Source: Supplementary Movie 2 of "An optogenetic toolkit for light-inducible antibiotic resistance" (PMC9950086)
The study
The authors put antibiotic resistance genes in Escherichia coli under the control of a split Cre recombinase (OptoCreVvd2) built to respond to blue light. Active Cre is designed to cut out a loxP-flanked transcription terminator lying between a promoter and the resistance gene. They test the design with genes for several antibiotics.

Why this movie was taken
It looks at single cells carrying the chloramphenicol version, OptoCre-cat, on a p15A plasmid (weakened enzyme variant catT172A, promoter P, RBS R). MG1655 cells sit on M9 agarose pads with 60 µg/mL chloramphenicol, which blocks protein synthesis, and IPTG to induce the split Cre. Left panel: kept in the dark. Right panel: blue light from an LED ring above the stage, starting immediately after cells are placed on the pads. The greyscale images show cells as dark rods; there is no fluorescent marker. 100x objective, 30 °C, one image every 20 min; printed clock 0 to 16 h. Scale bar 10 µm. The panels are different fields with different starting cell numbers.

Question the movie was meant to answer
How do individual cells behave over time on chloramphenicol with and without blue light?

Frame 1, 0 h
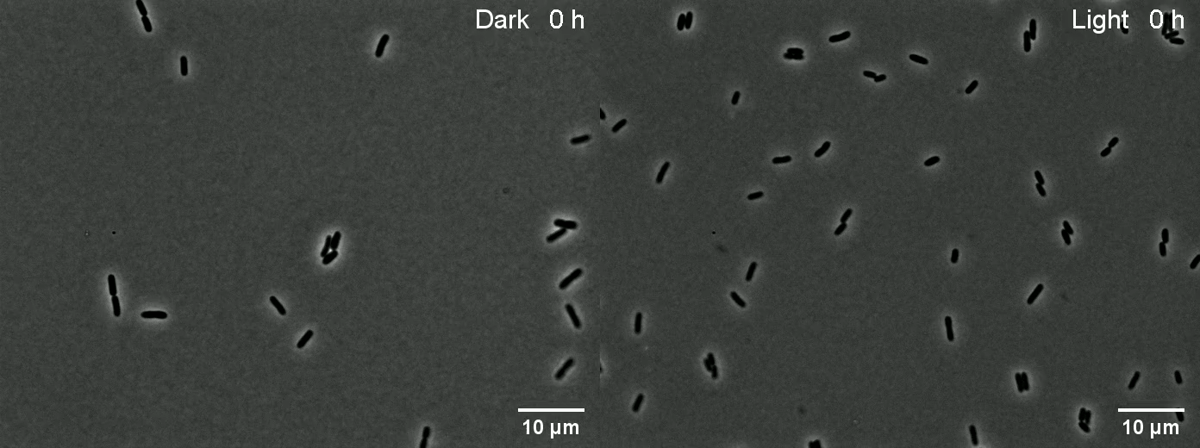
These E. coli carry a resistance gene that is built to stay silent until light rearranges its DNA. Chloramphenicol binds the large ribosomal subunit and blocks peptide bond formation, so a sensitive cell stops making protein and growing, usually without lysing. The cat enzyme would acetylate and inactivate the drug, but a terminator stops transcription before the gene. Blue light should make the Vvd photoreceptor domains dimerise and bring the IPTG-induced Cre halves together, so that Cre excises the terminator. Excision is permanent and heritable, though p15A's several copies per cell may not all switch at once.

The movie tests a race: a cell must recombine its plasmids and translate enough of a weakened enzyme while the drug is already attacking its ribosomes. The dark field shows how much escape occurs without light, for instance through residual Cre activity or leaky transcription.

At time zero both populations look intact: dense, smooth rods roughly 2–4 µm long, scattered singly or in small groups. The end-to-end and constricted pairs in the close-up are cells in or just past division, probably reflecting growth before plating. The light field simply starts with more cells. Nothing yet shows drug arrest or resistance, and recombination itself is invisible here; only later growth can report it.

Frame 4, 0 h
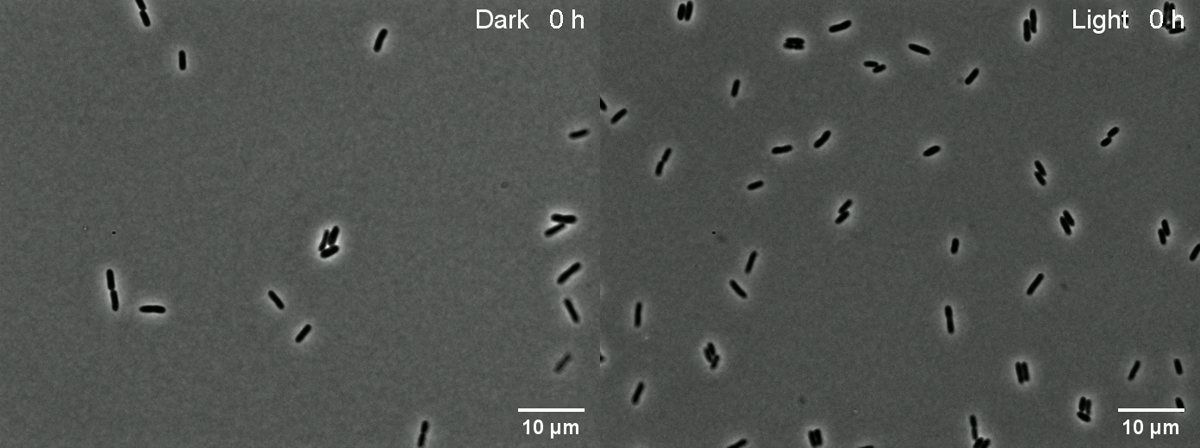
The drug is holding the dark cells at a standstill, while some cells in the light are still growing and dividing slowly. The dark rods keep their length and arrangement, as expected when chloramphenicol stalls translation and no new envelope or division machinery can be made. One dark cell near the edge of its field turns paler at the end. It may be losing cytoplasm or simply tilting out of focus, and one frame cannot decide.

In the light, several rods lengthen slightly. One that was a single rod is now a constricted, kinked pair, and some daughter pairs slide alongside each other, as *E. coli* daughters often do once growth pushes them apart. These cells must still be translating some protein. Early Cre excision and CAT production could explain this, but so could leaky CAT expression or a division already under way before the drug took full hold. With the clock still at 0 h, sustained growth is needed to tell these apart.

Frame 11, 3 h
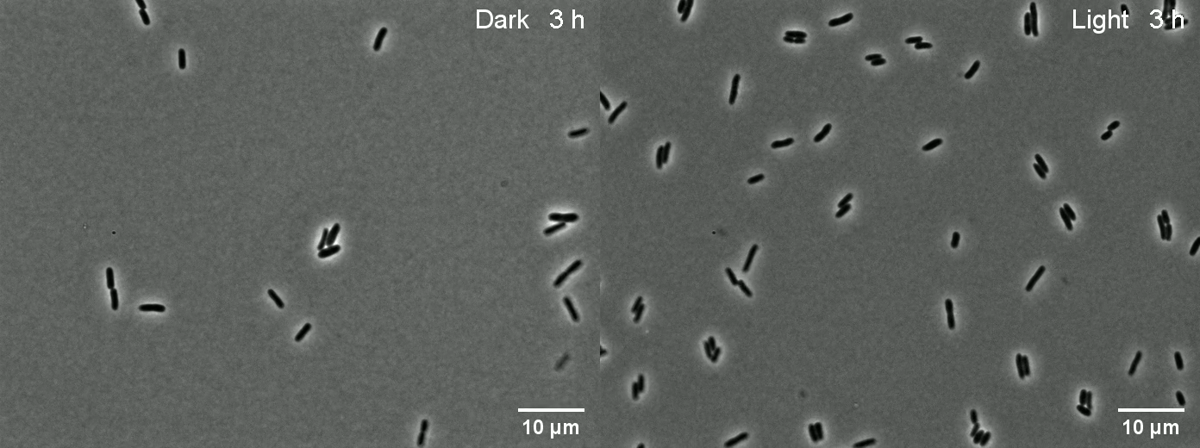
Under light, the population is splitting into cells that keep translating and cells that remain arrested. Several illuminated rods lengthen and divide at different times, some around 1 h and others between 2 and 3 h. One late divider lengthens before splitting into a kinked pair, and another rod reaches roughly twice its starting length without separating. Such sustained elongation makes a division merely finishing at plating a weaker explanation for these cells. Yet none manages much more than one doubling in 3 h, so the drug probably still occupies many ribosomes.

Neighbouring lit cells hardly change. They may differ in Cre level, in how many plasmid copies have recombined, or in whether enough CAT was made before translation stalled; none of this is visible here.

In the dark, most rods keep their length, but arrest is not absolute. One rod near the field edge grows by about a third, to nearly 6 µm, and begins to constrict; a neighbouring rod and one in the central cluster creep longer too. That could be residual translation or leaky CAT. The pale dark cell fades further while its neighbours stay sharp, which favours loss of contents, though defocus remains possible.

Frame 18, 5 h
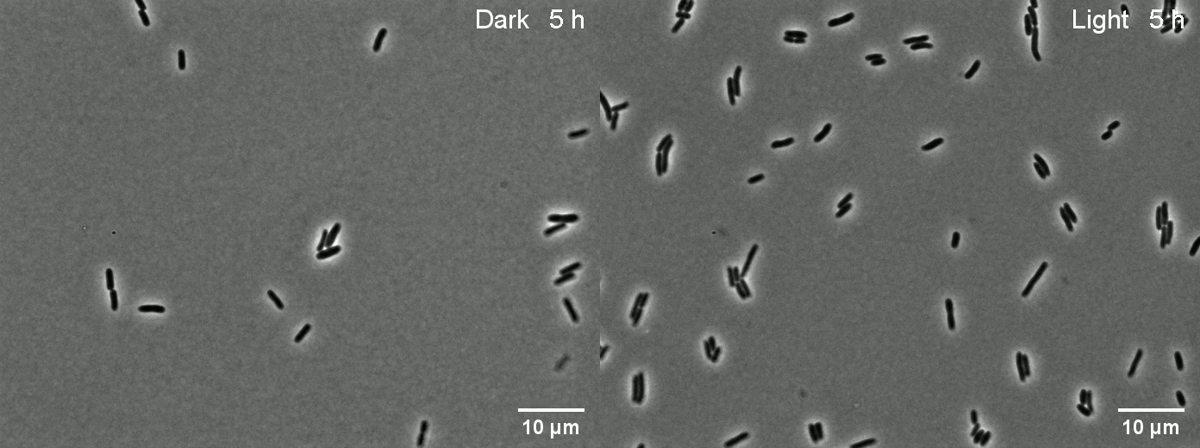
Growth under light is now concentrating in particular lineages, as expected if a heritable change lets some cells keep translating. Near the edge of the lit field, one small cluster lengthens into two offset pairs, and other already divided groups also keep growing. One lit rod splits between 3 and 4 h and its daughters slide alongside each other, while another elongates without separating. The faster groups double their footprint in roughly 3 h. Cre excision would pass to daughters with the plasmids, and CAT in the cytoplasm would let both inactivate the drug. That is probable but unseen; inherited CAT from leaky expression could look similar this early.

Many lit neighbours barely change, so light alone does not guarantee escape. Growth remains slow, consistent with a weakened enzyme only partly offsetting the drug.

In the dark, the long constricting rod divides soon after 3 h, and its daughters then lengthen only slightly, from about 2.7 to 3 µm. One rod in the central cluster also creeps longer, but the rest keep their size. This looks like residual translation rather than full resistance, though a little leaky CAT would look the same. The pale cell remains ambiguous.

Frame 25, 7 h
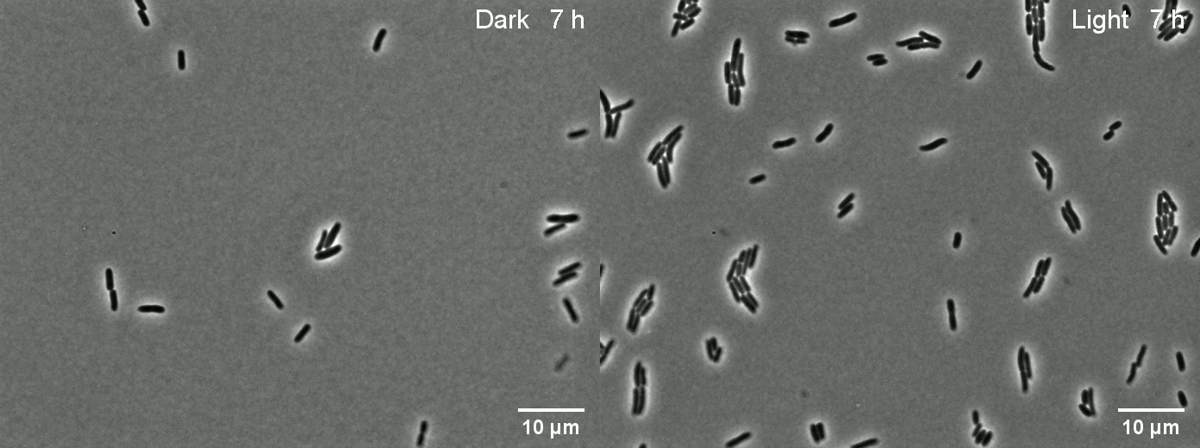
Sustained resistance is now the better explanation for the growing lit lineages, because daughters and their relatives keep elongating and dividing instead of stopping after one division. Beside a quiet group of single cells, a pair splits into four by about 6 h and its descendants keep lengthening and sliding past one another. A nearby cluster with one long member divides soon afterwards and packs into a microcolony, roughly doubling its cell number. CAT made once and then diluted by growth should fade, so continued synthesis, probably from recombined plasmids, fits better. The fastest lineages now double in roughly 2 h, quicker than earlier, perhaps as CAT accumulates and frees more ribosomes.

Escape is still not synchronous: a long single rod splits near 6 h and another only near 7 h, while many close neighbours stay arrested. One arrested, constricted cell pair bulges from its middle near 7 h, which suggests a weakening wall. Neighbours sharing the pad gain no visible rescue from CAT in growing cells.

In the dark, the two daughters of the earlier division and one rod in the central cluster still lengthen by roughly a tenth in 2 h. Their translation is therefore suppressed rather than abolished, but nothing there approaches the lit rate.

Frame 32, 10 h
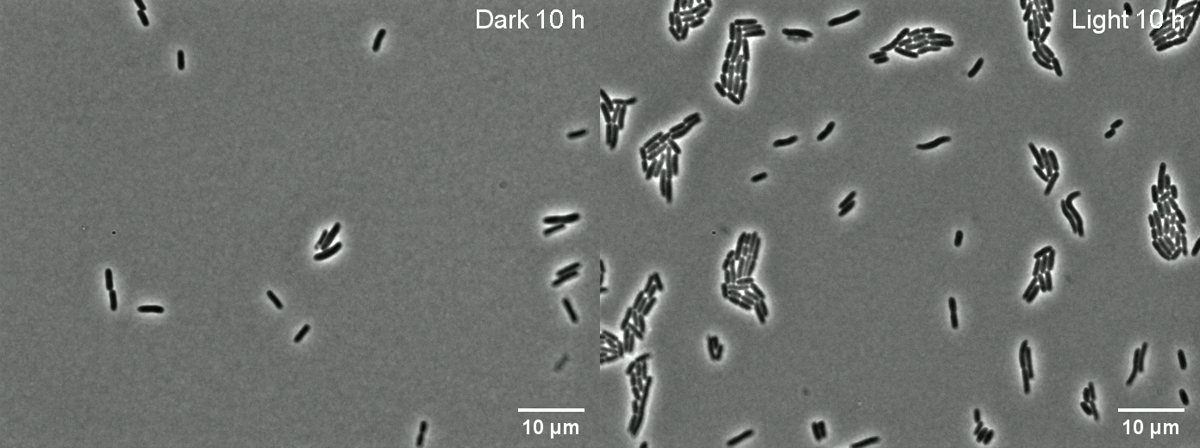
The resistant lineages under light are now in sustained outgrowth, and their daughters keep translating well enough to build microcolonies. Several compact groups slightly more than double their footprint since the 7 h view, a doubling time near 2 h for fast and late-starting groups alike. A balance between drug entry and inactivation by the weakened CAT probably sets this pace. As rods lengthen against neighbours they cannot easily push aside, chains buckle and cells fan outward or turn across the pack.

Slower lineages also advance. One small group adds cells, while its neighbours lengthen into bent rods without clearly separating, so elongation is running ahead of division there.

Many lit single cells remain the same length. They may never have excised the terminator, or excised it too late, with too few free ribosomes to make the CAT that would release them. Arrest and death usually look alike here, but the constricted pair that had bulged abruptly pales by 8 h and fades to a ghost, so it has probably lysed beside an intact, elongating sister rod.

In the dark, the same few rods creep longer, one near the edge reaching about 5.5 µm, while one end of a slender cell pales. None forms a microcolony.

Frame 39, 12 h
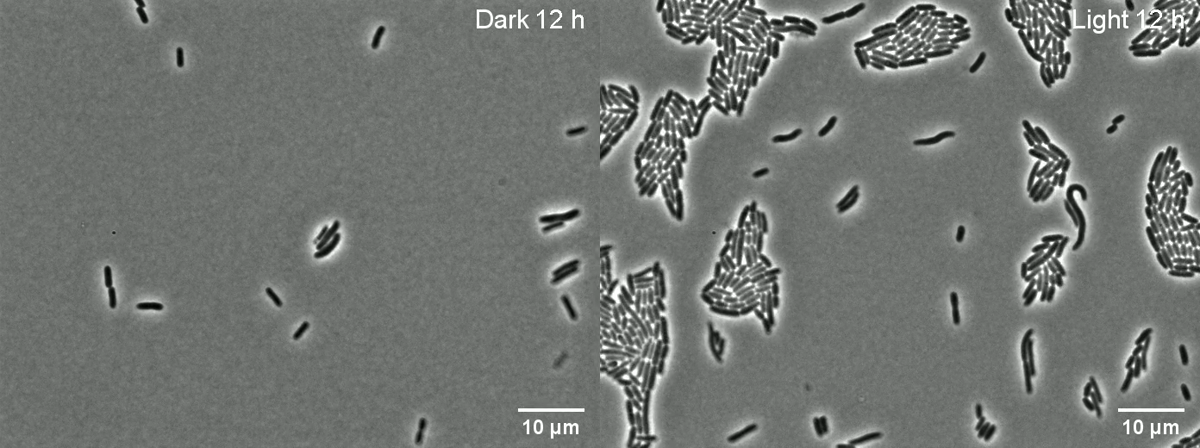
The resistant lineages are now translating well enough to grow a little faster than before: several microcolonies more than double in just over 2 h, with doubling times of roughly 1.5 to 2 h. CAT has probably kept accumulating, perhaps as more plasmid copies recombine, though growing colonies could also be lowering the drug locally. Against that second idea, many isolated lit cells, some near large packs, stay arrested.

As descendants crowd together, colonies broaden, projecting chains fold into the pack, and neighbouring lineages begin to touch. Most of these cells keep an ordinary length, so division keeps pace with growth.

It does not in one bent group, where a hooked filament lengthens from about 8 to 13 µm without visibly separating. Its translation clearly supports envelope growth, but division proteins may be limiting, or DNA damage may be blocking septation. Other small groups expand slowly, consistent with unequal or later CAT production.

Most dark cells remain static, but the few slow ones keep lengthening. The longest, near the field edge, passes 6 µm and starts to bend without separating, so these cells also make envelope faster than they divide.

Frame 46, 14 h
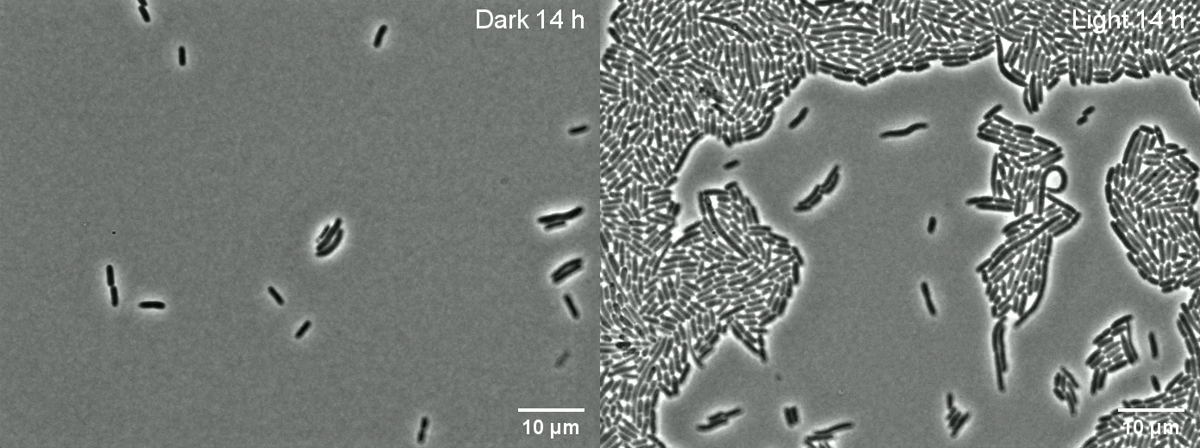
The resistant lineages keep translating and dividing fast enough to at least double again in just over 2 h, and their microcolonies now fuse into a continuous sheet around the sides of the lit field. The advancing sheet overruns at least one lone, little-changed cell, while others beside it remain short and undivided. Their continued arrest still argues against a general rescue by neighbours detoxifying the pad, although CAT-bearing cells may lower the drug locally.

One small lit group that had barely grown now doubles and gains cells. It may have crossed a CAT threshold late, or felt slightly less drug; its start cannot separate these.

The hooked filament keeps making envelope: its end coils into a closed loop while the rest extends along the adjoining pack. A sharp hinge then opens between the two packs, and the looped part, the hinge arms and a long trailing rod look separate, so the filament has probably divided late, as growing neighbours pushed it apart.

In the dark, the few slow rods lengthen further, one to about 7 µm, without founding a microcolony. The longer outer rod of the central cluster starts to pale at the end, perhaps losing contents.

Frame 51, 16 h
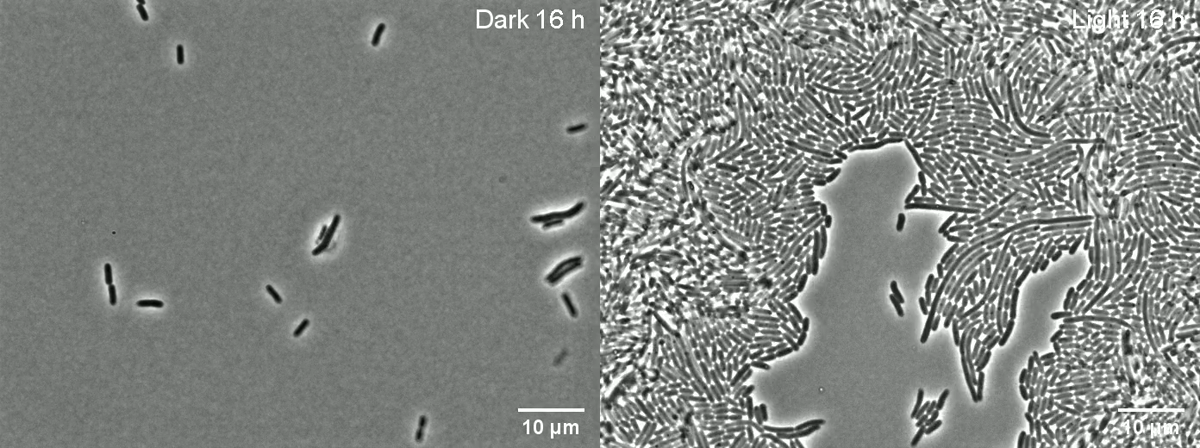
The resistant lineages now fill about three quarters of the lit field with a continuous sheet, and their growth outruns the room available on the pad. As fronts from separate colonies meet, rods align into flowing files. In the oldest, densest regions, and by 16 h along a seam between colonies, cells overlap and leave focus, probably because growth pressure buckles them into a second layer. The looped remnant of the filament is squeezed into that seam and can no longer be followed.

In the remaining gap, a long-quiet lone rod lengthens and splits into offset daughters, while a shorter neighbour does not. It was therefore viable. Late CAT build-up fits, but so does detoxification by the approaching sheet: in pneumococci, CAT-bearing cells let sensitive neighbours grow on a chloramphenicol surface (PMC5189934).

In the dark, the slow growers continue: one bent rod or unseparated pair near the edge exceeds 8 µm, and the middle rod of the central cluster reaches about 7 µm. The outer rod beside it fades stepwise and is almost gone by the last view, so it has probably lost its contents, though lifting out of focus could contribute. No dark microcolony has formed by 16 h.

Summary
Chloramphenicol stalls translation, so each *E. coli* must make enough CAT before the drug disables the ribosomes needed to make it. Blue light should assemble split Cre, which excises the terminator and switches on the weakened *cat* gene heritably. Excision, CAT and drug levels were all unseen; growth was the only readout.

In light, some cells lengthened and divided by 3 h, at different times and with little more than one doubling. By 7 h particular lineages kept dividing, best explained by continued, inherited CAT synthesis. Their doubling time shortened from about 3 h at first to about 2 h by 7 to 10 h and 1.5 to 2 h by 12 h, probably as CAT accumulated. By 16 h they had fused into a sheet covering about three quarters of the field and piled up in places. Several neighbours stayed arrested to 12 h or later, and one arrested pair bulged and faded, probably lysing, near 8 h.

In the dark, one rod divided soon after 3 h, and its daughters kept lengthening slowly. A few other dark rods also lengthened from the first hours to the end, far more slowly than lit lineages; most never changed.

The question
Without light, most cells stay arrested for 16 h; a few lengthen slowly throughout, some fade, and none forms a microcolony. With light, cells respond unequally: some lineages resume growth within hours and take over the field, others wait many hours or never visibly grow. The 3 and 7 h frames show the divergence, and 12 and 16 h the outcome.

The movie answers the descriptive question clearly for these fields. It answers the mechanism only partly: it shows no excision, and no lit cells lacking the construct. Roughly twenty dark cells cannot exclude rare escape, and the fuller lit field began with more chances for it.

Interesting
First, lit cells escape at very different times, and one lone rod divides only near the end. Threshold-like CAT feedback, unequal excision or local detoxification, known for CAT-bearing pneumococci (PMC5189934), could explain this. The heterogeneity is certain, its cause is not. An excision-activated fluorescent reporter, plus sensitive cells mixed with CAT producers, would separate these.

Second, one lit cell became a hooked, looping filament of about 13 µm by 12 h, and probably divided only near 14 h, while most colony cells kept normal length. Envelope growth had outrun division, perhaps through DNA damage or scarce division proteins. Some slow lit and dark cells also grew long undivided, so partial drug inhibition may favour this. SOS and FtsZ reporters, with illuminated Cre-less controls, would test it.

Third, a few dark rods, near the field edge and in the central cluster, elongate slowly, the longest rod or pair exceeding 8 µm, while one cluster rod that had lengthened fades away after 14 h. Leaky CAT, dark Cre activity or drug loss are possible; a Magnet-based split Cre switched about 6% of yeast cells in darkness (PMC7997657). I am sure of the lengthening, not its cause; the fading is probably loss of contents. Dark cells lacking *cat* or Cre, PCR for excision and a permeability dye would discriminate.

